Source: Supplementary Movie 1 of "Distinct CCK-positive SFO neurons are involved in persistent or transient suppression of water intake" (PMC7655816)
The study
The authors examine neurons that make the neuropeptide CCK in the subfornical organ (SFO), a forebrain site that senses body-fluid state, and test their part in the control of drinking in mice.

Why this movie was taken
It is part of the recordings of CCK-positive neurons in awake CCK-Cre mice under the Na-depleted condition (furosemide, a diuretic, plus a Na-deficient diet) and in response to salt intake (0.3 M NaCl to drink). A Cre-dependent virus makes CCK-positive neurons express the calcium sensor GCaMP6f (grey scale; brighter when calcium rises). Images come from a head-mounted miniature microscope through a GRIN lens aimed 200–300 µm above the SFO, acquired at 15 frames per second and motion-corrected. Single panel. The frames seen carry no clock, scale bar or condition label, so playback speed and where one condition gives way to another are not known. The frames look background-subtracted, but this is not stated.

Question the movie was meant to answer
Does calcium activity in individual CCK-positive neurons differ between the Na-depleted condition and salt intake, and if so, in which cells and when?

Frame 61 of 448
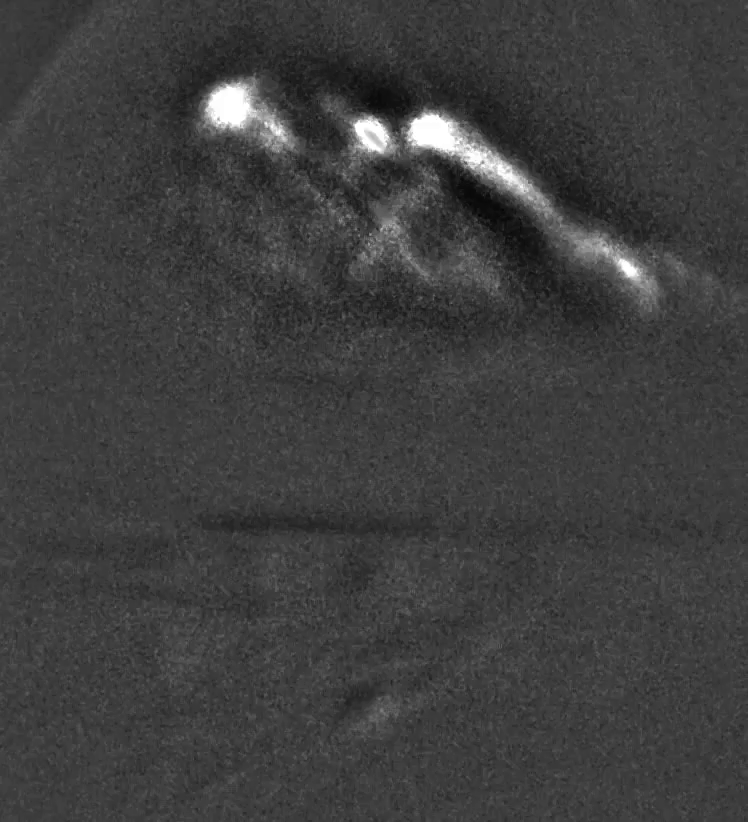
The subfornical organ has no blood-brain barrier, so its cells can sense circulating sodium and angiotensin II and influence thirst and salt appetite. The opening title places this recording "under Na-depleted condition": the body is short of sodium and fluid, angiotensin II is raised, and the animal needs salt while plain water would dilute its blood further. Other work proposes that CCK neurons here are excitatory and drive GABAergic interneurons, through CCK-B receptors, to restrain water-drive neurons during sodium depletion [PMC10937250]. The movie asks which CCK neurons carry such a signal. GCaMP6f reports it indirectly, brightening when spikes let calcium in.

As the recording begins, a few CCK neurons probably already hold high calcium while most of the field is quiet. Two strongly bright, rounded bodies look like active somata, one with a short tail and one continuous with a long band that brightens again at its far end. That band could be a thick process, several cells in a row, or fluorescence along a vessel. Between them, a small oval has a dimmer core, perhaps a nucleus excluding GCaMP, though display clipping could mimic this. Faint crossing strands below may be neurites. One frame cannot separate sustained firing from a brief transient.

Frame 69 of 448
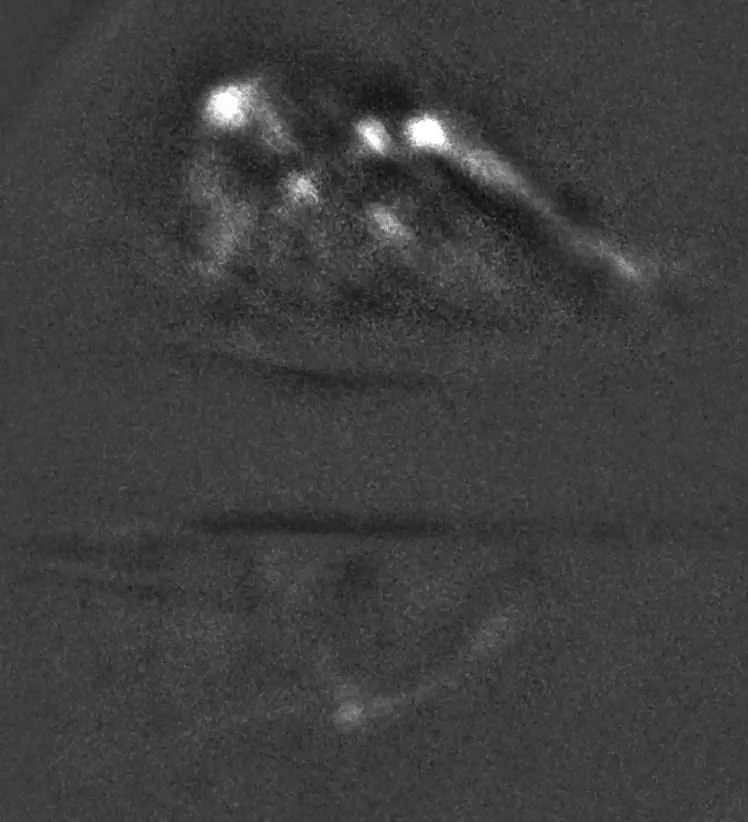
Activity among the CCK neurons is probably shifting from cell to cell rather than rising or falling together. Two small bodies below the bright row emerge one after the other, first where the faint strands crossed, then nearer the left bright cell, as expected if separate somata begin firing and calcium enters. The strands fade meanwhile, and the long band dims steadily while its rounded head stays bright. The head may therefore be a still-active soma, with less calcium or out-of-focus signal along the band.

A weaker spot with an attached strand appears late, far from this group, perhaps a neuron and its process. Because textures also change across the field, a small focal shift could contribute, though the staggered onsets favour separate calcium events. With no salt given yet, such turn-taking would belong to the depleted state itself.

The central oval's dark core filled in as that cell dimmed, so display clipping now seems likelier than a GCaMP-free nucleus.

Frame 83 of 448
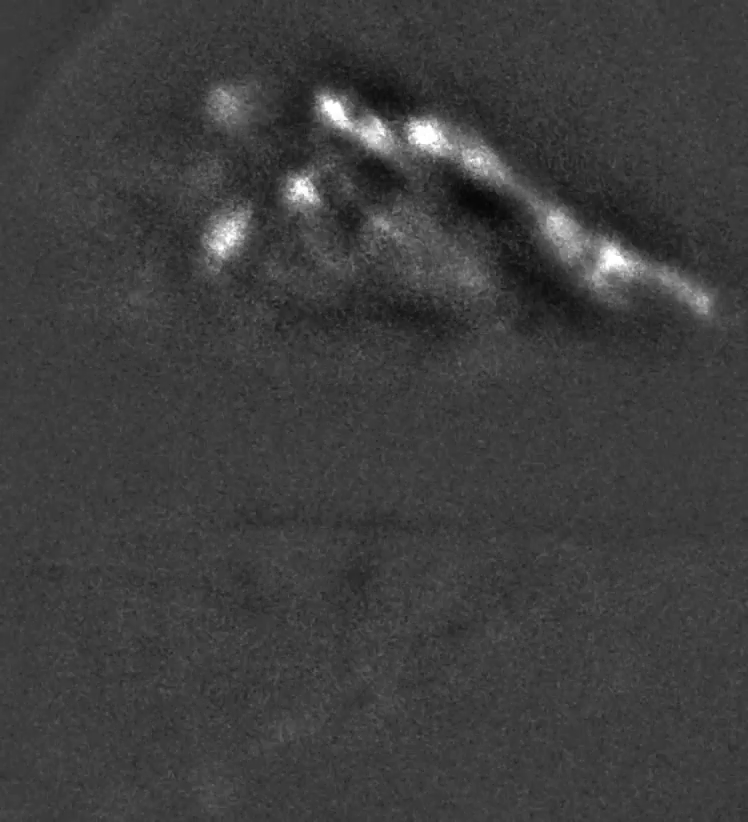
The CCK neurons continue to trade activity, and a row of them along the band now probably carries raised calcium together. The band's dimming was a trough: its head also weakened, then both recovered, and by the end the band has broken into a string of separate bright bodies reaching beyond its former end. This favours several somata in a row over the single soma with a process suggested earlier, though beads along a neurite or vessel remain possible.

A new body joins the near end of the row, beside the central oval, while the bright left cell fades steadily, as expected when firing slows and calcium is cleared. Below it, a diffuse patch sharpens into a compact cell. Of the two bodies that emerged earlier, one peaks and then eases, while the other nearly disappears. The distant spot and strand also vanish.

Background lines fade at the same time, so a focal shift may contribute. These mixed rises and falls reveal no single population-wide response: sodium shortage is constant here, yet each cell follows its own course.

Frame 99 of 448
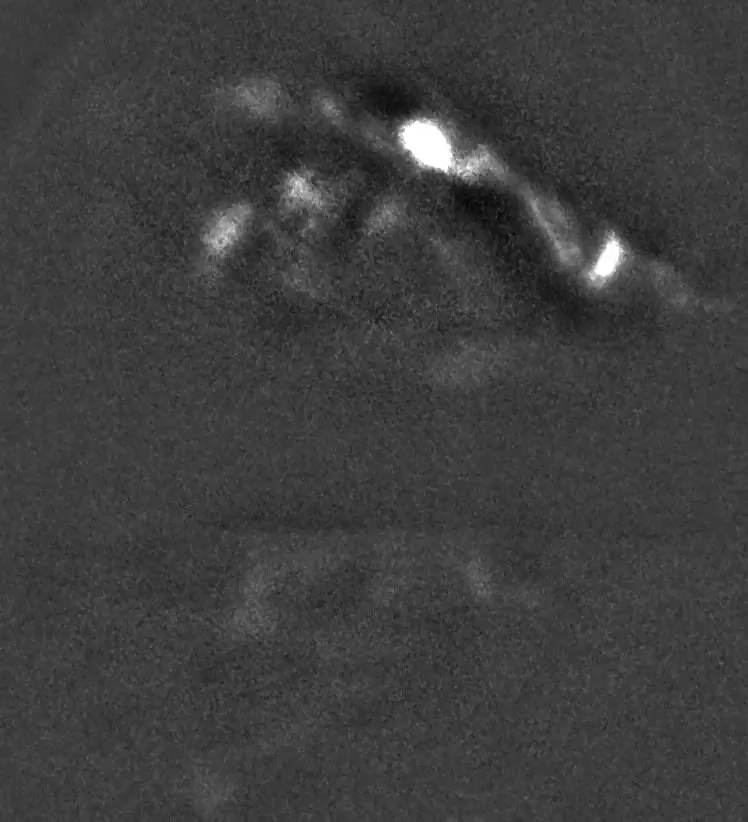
The row of CCK neurons is splitting into separate activity patterns, with one cell probably entering strong, sustained firing. The soma at the head of the former band brightens and seems to enlarge until it saturates the display, then stays high. Continued spiking could bring calcium in as fast as it is cleared, though the unknown playback speed prevents a firing estimate. A second, compact body farther along the row also brightens and holds.

The two bodies at the near end and the tip beyond the far end fade meanwhile, so the row's shared high-calcium state was brief. These opposite changes along one line strengthen the case for distinct cells and are hard to explain by uniform fluorescence along a vessel. The small cell below the near end peaks early, then weakens; its left neighbour dims modestly.

Very faint patches emerge late below the row and in the lower field, possibly from deeper cells or background. The population response remains mixed, as if the depleted state permits strong firing without forcing it on every cell.

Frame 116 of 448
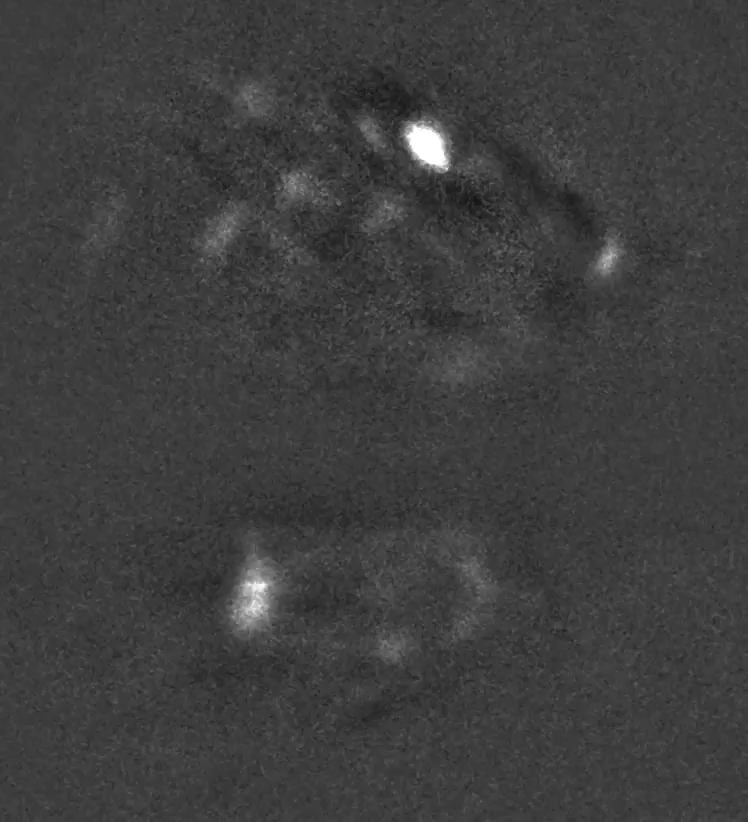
A second group of CCK neurons, far below the row, probably becomes active while most of the row quiets. The faint lower patches noted earlier strengthen into a bright body and, slightly later, an incomplete ring of spots and arcs around a darker centre. The ring peaks and fades while the bright body persists, so that body is probably a separate cell whose firing keeps calcium high. The rest could be neighbouring somata, neurites or out-of-focus signal around a vessel.

In the row, the head soma remains saturated, though its bright area shrinks slightly. The connecting band and the tip beyond it flicker, then fade nearly together, with the compact far body dimming more slowly. This shared loss weakens my earlier reading of the whole band as a chain of somata: its middle may be a process or neuropil between two active cells. A small focal shift could contribute, but the persistent head and rising lower body argue against a field-wide dimming.

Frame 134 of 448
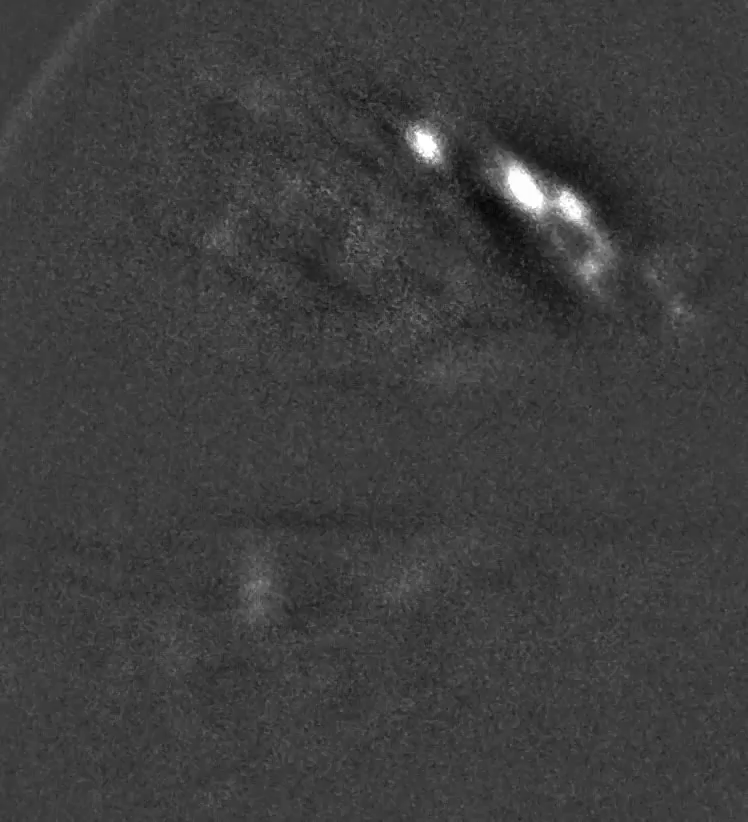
Calcium activity is probably passing back to the CCK neurons along the row while the most active lower cell quiets. The compact far body first fades to a thin arc. Then two bodies brighten almost together, one within the formerly silent band and one near its far end. A third, nearer the head, stays faint until late, then rises abruptly to saturation. These separate onsets within the band reverse my last reading of its middle as process or neuropil, and again favour distinct somata. The far pair encloses a dark core, either a nucleus excluding GCaMP or neurites and cells around something unlabelled.

The head soma's saturated area shrinks steadily and the bright lower body dims, consistent with slowing firing and calcium clearance. Beside that body, inside the former ring, a pair of small patches flashes briefly as the row re-awakens, so the lower group is not simply shutting down. Dark flanks beside the row are probably a filtering effect, not inhibition. A curved edge, perhaps the lens rim, emerges at the field's corner, so motion or focus may contribute, but cannot easily explain the staggered rises.

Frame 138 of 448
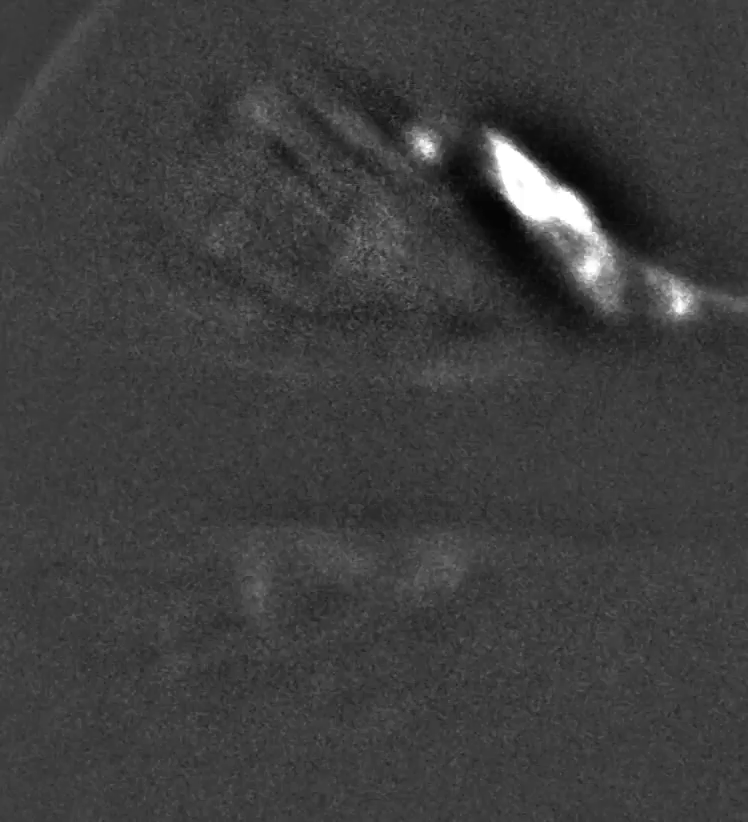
The CCK neurons along the band probably enter a stronger, shared calcium rise while the head soma keeps quieting. The saturated body nearest the head changes little at first, then expands abruptly and merges with its neighbour. The body near the far end dips slightly before brightening too, and the tip beyond it strengthens in the same step. Such near-simultaneous onsets could reflect common synaptic or hormonal drive, though neighbouring cells' blurred light also overlaps. The merged outline probably reflects that blur and display saturation rather than cell swelling.

The head soma loses brightness early and then levels off low, so the recruitment is selective. A thin curved strand appears beyond the tip as it brightens, perhaps a neurite filling with calcium, or a vessel edge. Faint parallel strands also sharpen beside the head and diffuse patches appear in the lower group, so movement or focus may contribute to the sudden jump.

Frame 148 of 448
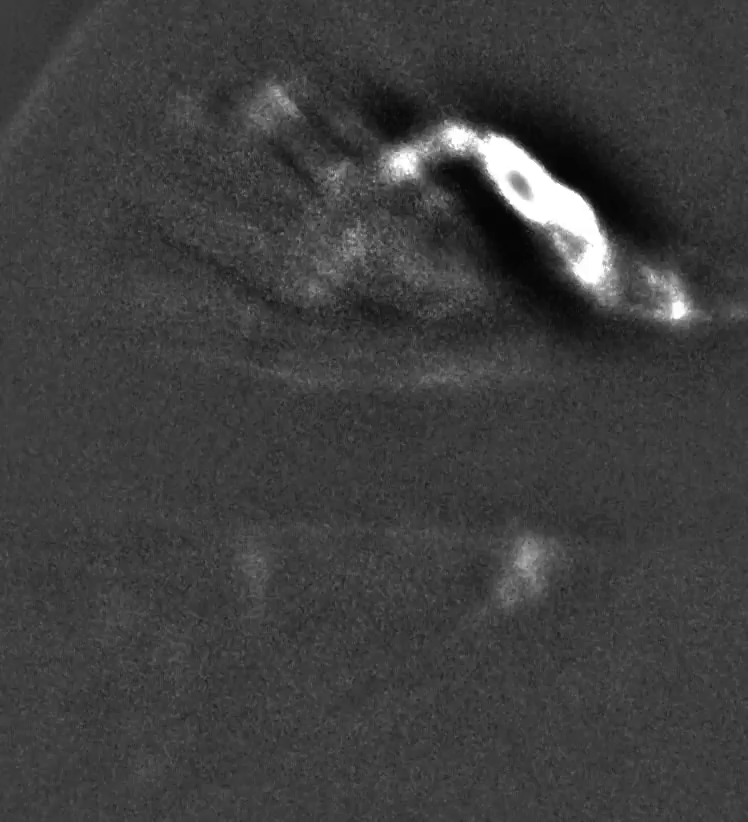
Calcium activity probably spreads back to the near end of the row, while the band pulses again rather than rising steadily. The old head soma fades as a body just beside it brightens gradually, a handover between neighbouring cells. The band jumps to one peak at once, eases, then rises again; in that second step another body appears abruptly between head and band as the far body and tip brighten. Its neurons probably share repeated bursts of excitatory input. However, the first jump is the sharpest whole-field change of this recording, so sudden movement or a focus shift may have raised several of them together.

The lower neurons follow a different course: the earlier bright cell and a nearby patch fade as another cell, off to their side, strengthens steadily. A small cell at the far end of the strands also brightens. This argues against one field-wide cause for everything.

The dark core in the brightest body appears when its signal is highest, which suggests saturation or clipping more than a GCaMP-free nucleus.

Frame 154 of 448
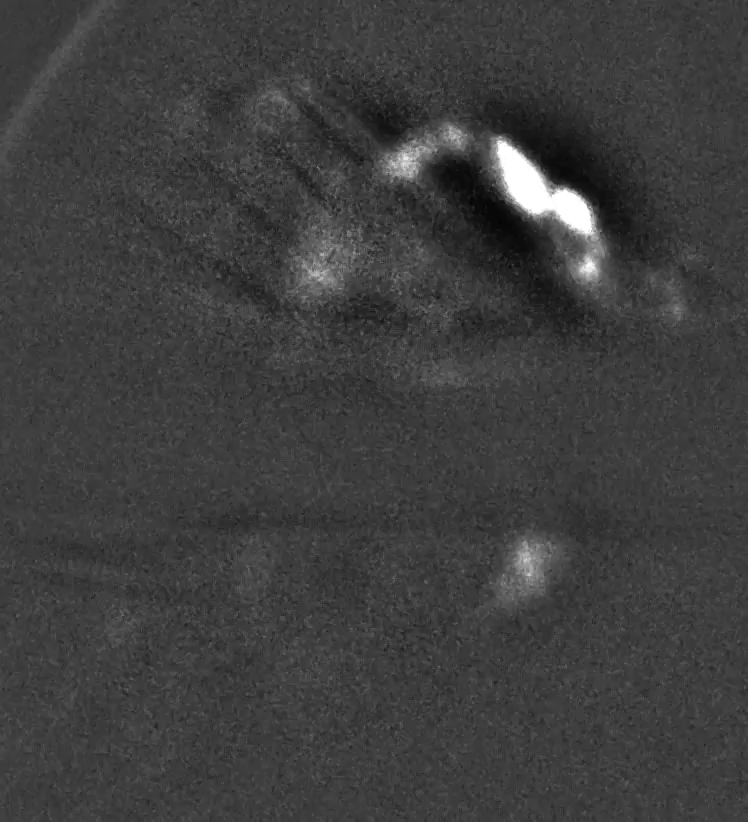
The CCK neurons along the band are probably coming down from their shared burst, their calcium being cleared as firing slows. The fall is smooth over the whole interval, unlike the abrupt rise before it. It is also uneven: the tip and its strand nearly vanish and the far body shrinks to a spot, while the two bodies nearest the head stay saturated. As their glare recedes, a narrow neck separates these two, supporting two neighbouring somata. The near-end cells weaken only modestly.

The core in the brightest body fills in as its signal falls, strengthening the case for a display artefact. The far body's core stays dim, so it is more likely a real unlabelled gap or nucleus.

Elsewhere, a diffuse patch below the near end gathers into a brighter spot, and the strongest lower cell holds steady as its neighbour fades, arguing against uniform dimming. The lens edge sharpens and new dark lines appear, however, so a focus shift may contribute.

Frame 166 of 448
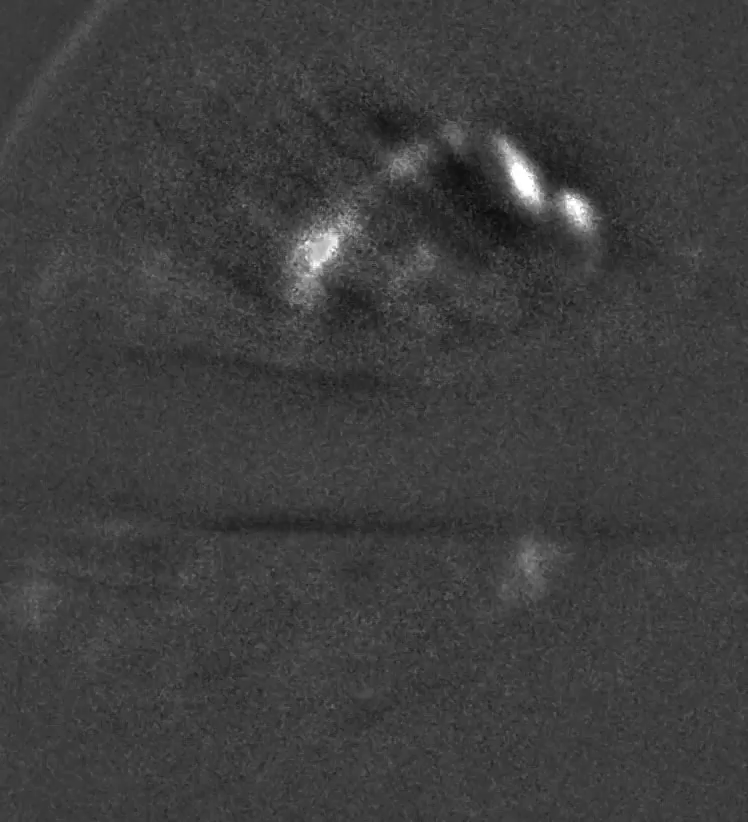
Calcium activity is probably passing from the band to a CCK neuron below the near end of the row. The band's cells keep decaying smoothly: the far body and tip fade into background, and the two saturated somata shrink to narrow cores with a clear gap between them. This is expected if firing has slowed and calcium is being cleared, and it confirms two separate sources. The near-end pair weakens too.

Against this decline, the diffuse patch below first spreads and shifts toward the row, then condenses and brightens in its new position. Its neighbours do not move, so a second soma probably took over from the earlier spot. Late on, it elongates toward the near-end pair along a faint bridge, which could be a process or blurred light.

The lower cell that had held steady now starts to fade as well. Dark lines deepen across the tissue, so focus or vessel changes may contribute.

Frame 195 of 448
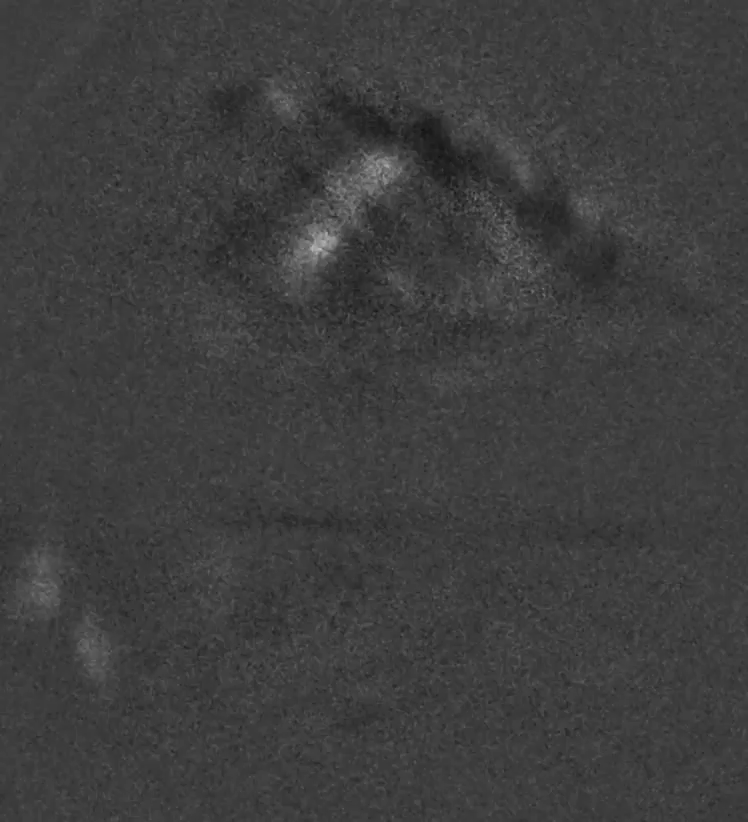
The band's CCK neurons have probably almost stopped their burst, as the two somata that dominated it decay gradually to faint traces, consistent with calcium being pumped out without renewed firing. The cell below the near end outlasts them, holding its signal before shrinking and dimming. Its delayed decline supports a separate source with its own drive.

Far from the row, two neighbouring lower cells brighten in close succession, peak together, then fade slowly, while the lower cell on the opposite side disappears. Their paired rise could reflect a shared input, and its timing again argues against one field-wide cause.

At the end, a diffuse rise near the near-end body joins the cell below through the former faint bridge, suggesting new activity in another soma or a process. The lens edge fades in the same step, however, so this may partly be movement or focus. The dark track replacing the band need not mean inhibition, since the subtracted baseline includes the row's own active periods.

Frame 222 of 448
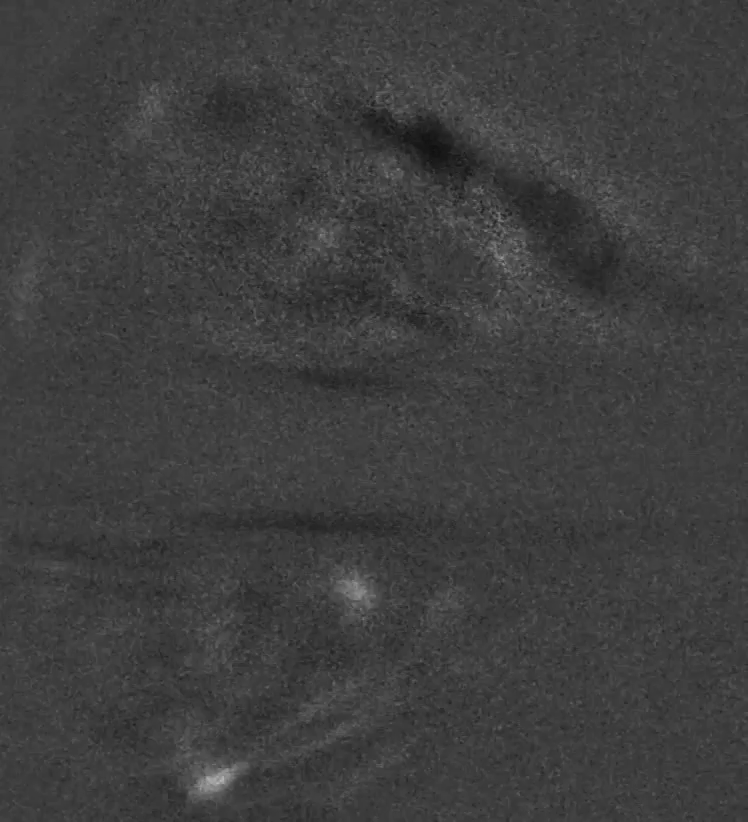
One CCK neuron in the lower field probably fires a discrete burst while the upper group goes quiet. Its soma emerges from background, brightens quickly to a peak, then dims over a longer period, the fast-rise, slow-decay course expected when spikes admit calcium faster than it is cleared. The lens edge comes and goes around that peak without matching this course, so focus alone is unlikely to explain it. Faint patches flank the soma only near its peak, perhaps weakly active neighbours or scattered light.

A small cell beyond the near end follows a weaker rise and fall, while the lower pair fades out. The cell below the near end decays steadily; its bridge vanishes early, so the joining was brief and weakens the case for a lasting connection. The row itself stays at its dimmest throughout, although the animal is still depleted: silence in these cells therefore does not by itself signal restored sodium.

Finally, an elongated body with parallel strands appears abruptly at the lower margin. It could be a neuron with filling neurites, but new dark lines appear in the same step, so movement remains possible.

